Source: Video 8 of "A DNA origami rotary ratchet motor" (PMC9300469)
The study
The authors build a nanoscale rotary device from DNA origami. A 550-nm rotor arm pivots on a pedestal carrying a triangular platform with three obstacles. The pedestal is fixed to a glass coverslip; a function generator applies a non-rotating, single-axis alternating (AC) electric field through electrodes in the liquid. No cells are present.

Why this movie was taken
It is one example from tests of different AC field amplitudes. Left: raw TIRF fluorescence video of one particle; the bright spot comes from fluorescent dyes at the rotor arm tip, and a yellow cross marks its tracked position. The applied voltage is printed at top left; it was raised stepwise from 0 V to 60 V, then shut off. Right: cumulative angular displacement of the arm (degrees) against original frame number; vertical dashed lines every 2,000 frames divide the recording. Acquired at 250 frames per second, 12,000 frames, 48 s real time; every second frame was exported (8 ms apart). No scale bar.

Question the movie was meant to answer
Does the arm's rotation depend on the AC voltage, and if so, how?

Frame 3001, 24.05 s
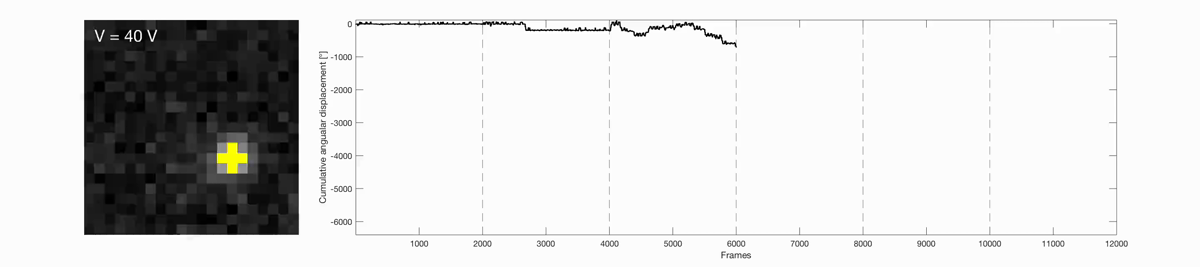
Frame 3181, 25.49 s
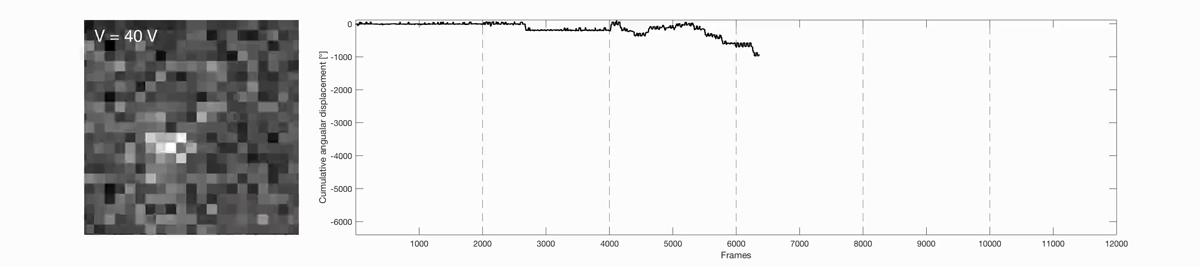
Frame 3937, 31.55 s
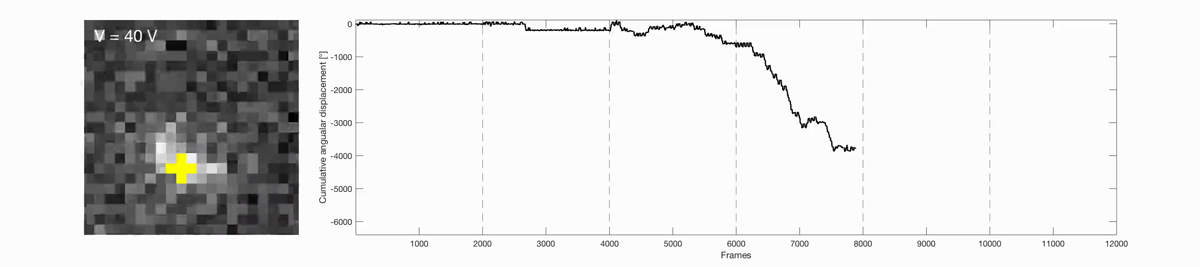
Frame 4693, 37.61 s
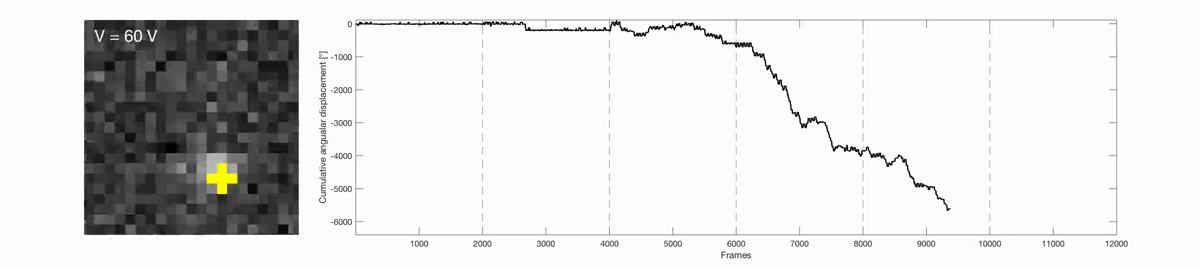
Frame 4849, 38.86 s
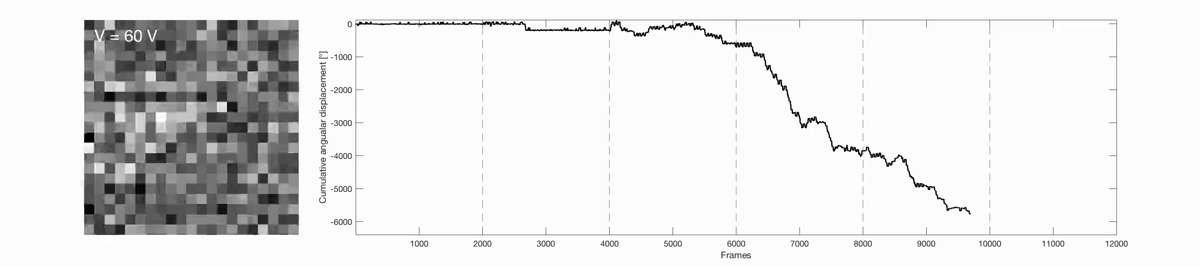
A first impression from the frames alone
More voltage does not give more rotation: 60 V yields fewer net turns than 40 V while the arm keeps rocking. Seen: the cumulative angle falls about nine turns in the 8 s at 40 V, but only about five in the roughly 7 s before rocking ends at 60 V. The tip still swings about five times a second through the 60 V stalls, so the arm is responding but not advancing. Established: a rocked Brownian ratchet has an optimum amplitude, because over-strong tilt removes the barrier asymmetry it depends on. Inference: this particle may be past its optimum at 60 V. Dye fading, device ageing, electrode polarisation limiting the real field, and missed turns in a noisier track are alternatives.

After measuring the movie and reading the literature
DNA motor turns less at highest voltage
In both filmed voltage sweeps (2 of 2 particles) a DNA-built motor made only about 60% as many net turns at 60 volts as at 40 volts while its arm kept rocking with the field; the paper already plots this for these same particles and for a set of 28 measurements.

What could not be tested comes first: no movie returns to 40 V after 60 V, and decoded frames 80 ms apart do not allow turns to be recounted. The drop is seen; its cause in this particle is inferred.

The motor is a DNA arm in an uneven energy landscape, rocked by a field that flips direction five times a second. If field and landscape compete on similar terms, the arm tends to fall one way round. If the field is too weak it stays in its well; if too strong, the landscape hardly matters.

The observation holds. The plotted angle gives 8.9 net turns in the 40 V step and 5.3 in the 60 V step, matching the authors' bars for this trace. Spot positions, partly taken from the tracker cross, show the arm swinging at 5 Hz with nearly full amplitude through most of 60 V. In Video 7, turning the other way, the counts are 20.0 and 11.5. So 2 of 2 filmed sweeps fall to about 60%. The authors' simulated sweep also turns from steady climb to oscillation at strong field.

A ratchet past its optimum is the best explanation for the device, but only partly secured for this particle. Progress is bursty, slowing begins before 60 V, and half-kiloframe bins do not separate. Video 7's fastest bin is the first at 60 V, with the loss later. The dye fades, the tracker fails in about half of sampled frames after frame 9,000, and rocking stops roughly 0.4-1.3 s before the printed 60 V ends.

As a control for time alone I opened two recordings at constant 20 V. One barely slows; the other loses about half its pace by its second half. Comparing neighbouring windows as long as one voltage step, progress falls in 5 of 6 pairs but never to 60%. Time may therefore contribute, yet did not produce so large a step there. These controls say nothing about ageing at 60 V.

None of this is new. The text gives an optimum in the amplitude band between 20 and 60 V; Fig. 3f plots this particle and Fig. 3g the same peak, N = 28. PMC11066961 reports a peak near 150 V and a fall by 300 V in a simpler rotor, explained by a nearly symmetric landscape.

Verdict: a real effect, already in the source paper. What remains is a caution, at about 0.35, that step order and time exaggerate the drop.

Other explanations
1. Time-dependent decline (ageing, sticking, electrode polarisation, heating), since voltage was only raised. For: within-step slowing in both sweep particles, Video 7's fast start at 60 V, and Video 2 slowing by about half at constant 20 V with the cross present in 93-100% of frames. Against: Video 1 barely slows (second half about 0.86 of first); no neighbouring window pair in the controls drops as far as 40 V to 60 V; rocking amplitude stays near full. The controls are at 20 V, so ageing at 60 V is untested. Main cause: about 0.3.
2. Missed turns in a fading track. For: signal and cross presence fall sharply after frame 9,000. Against: in frames 8,000-9,000 the cross is present in 90% of sampled frames and the trace shows only 2.9 turns. Not testable by retracking here. Main cause: about 0.1; some contribution: about 0.4.
3. Chance bursts. For: p = 0.49 and 0.34 over bins. Against: same direction in 2 of 2 particles and in the published set. About 0.1.
4. Shorter effective 60 V window. Rocking stops about 0.4-1.3 s before the label changes. Allowing about 7.1 s gives about 0.15 turns per cycle, still below 0.223. A contributor, not the cause.

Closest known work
PMC9300469 (source, opened): same particle, same trace, same 40 V versus 60 V comparison, plus N = 28 and simulation. Nothing essential is left as new.
PMC11066961 (Rothfischer et al. 2024, opened): DNA origami rotor without designed obstacles, 5 Hz field; speed peaks near 150 V and falls by 300 V, explained by a landscape dominated by the external field. Same phenomenon and mechanism; different device and voltages.
PMC10533559 (active particles in a rocking ratchet; not opened, abstract opening only): related theory, less close.
Left over: only the caution about step order and time.

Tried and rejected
Display or tick error: calibration reproduces the paper's bars. Field failure through 60 V: rejected up to about frame 9,540, as 5 Hz amplitude is kept. Label mismatch as the full cause: rejected, the rate correction is about 12%. Time alone as the full cause: weakened but not excluded by Videos 1 and 2. Counting missed turns: not possible with frames 80 ms apart. A first script crashed on an empty window and was replaced by a check. Isolated spikes in the digitised trace at 2,000, 4,000 and 9,000 come from dashed lines or image marks. In Video 7 a neighbouring bright spot at the lower edge contaminates the spot signal and 5 Hz measures of; it was masked in checks.

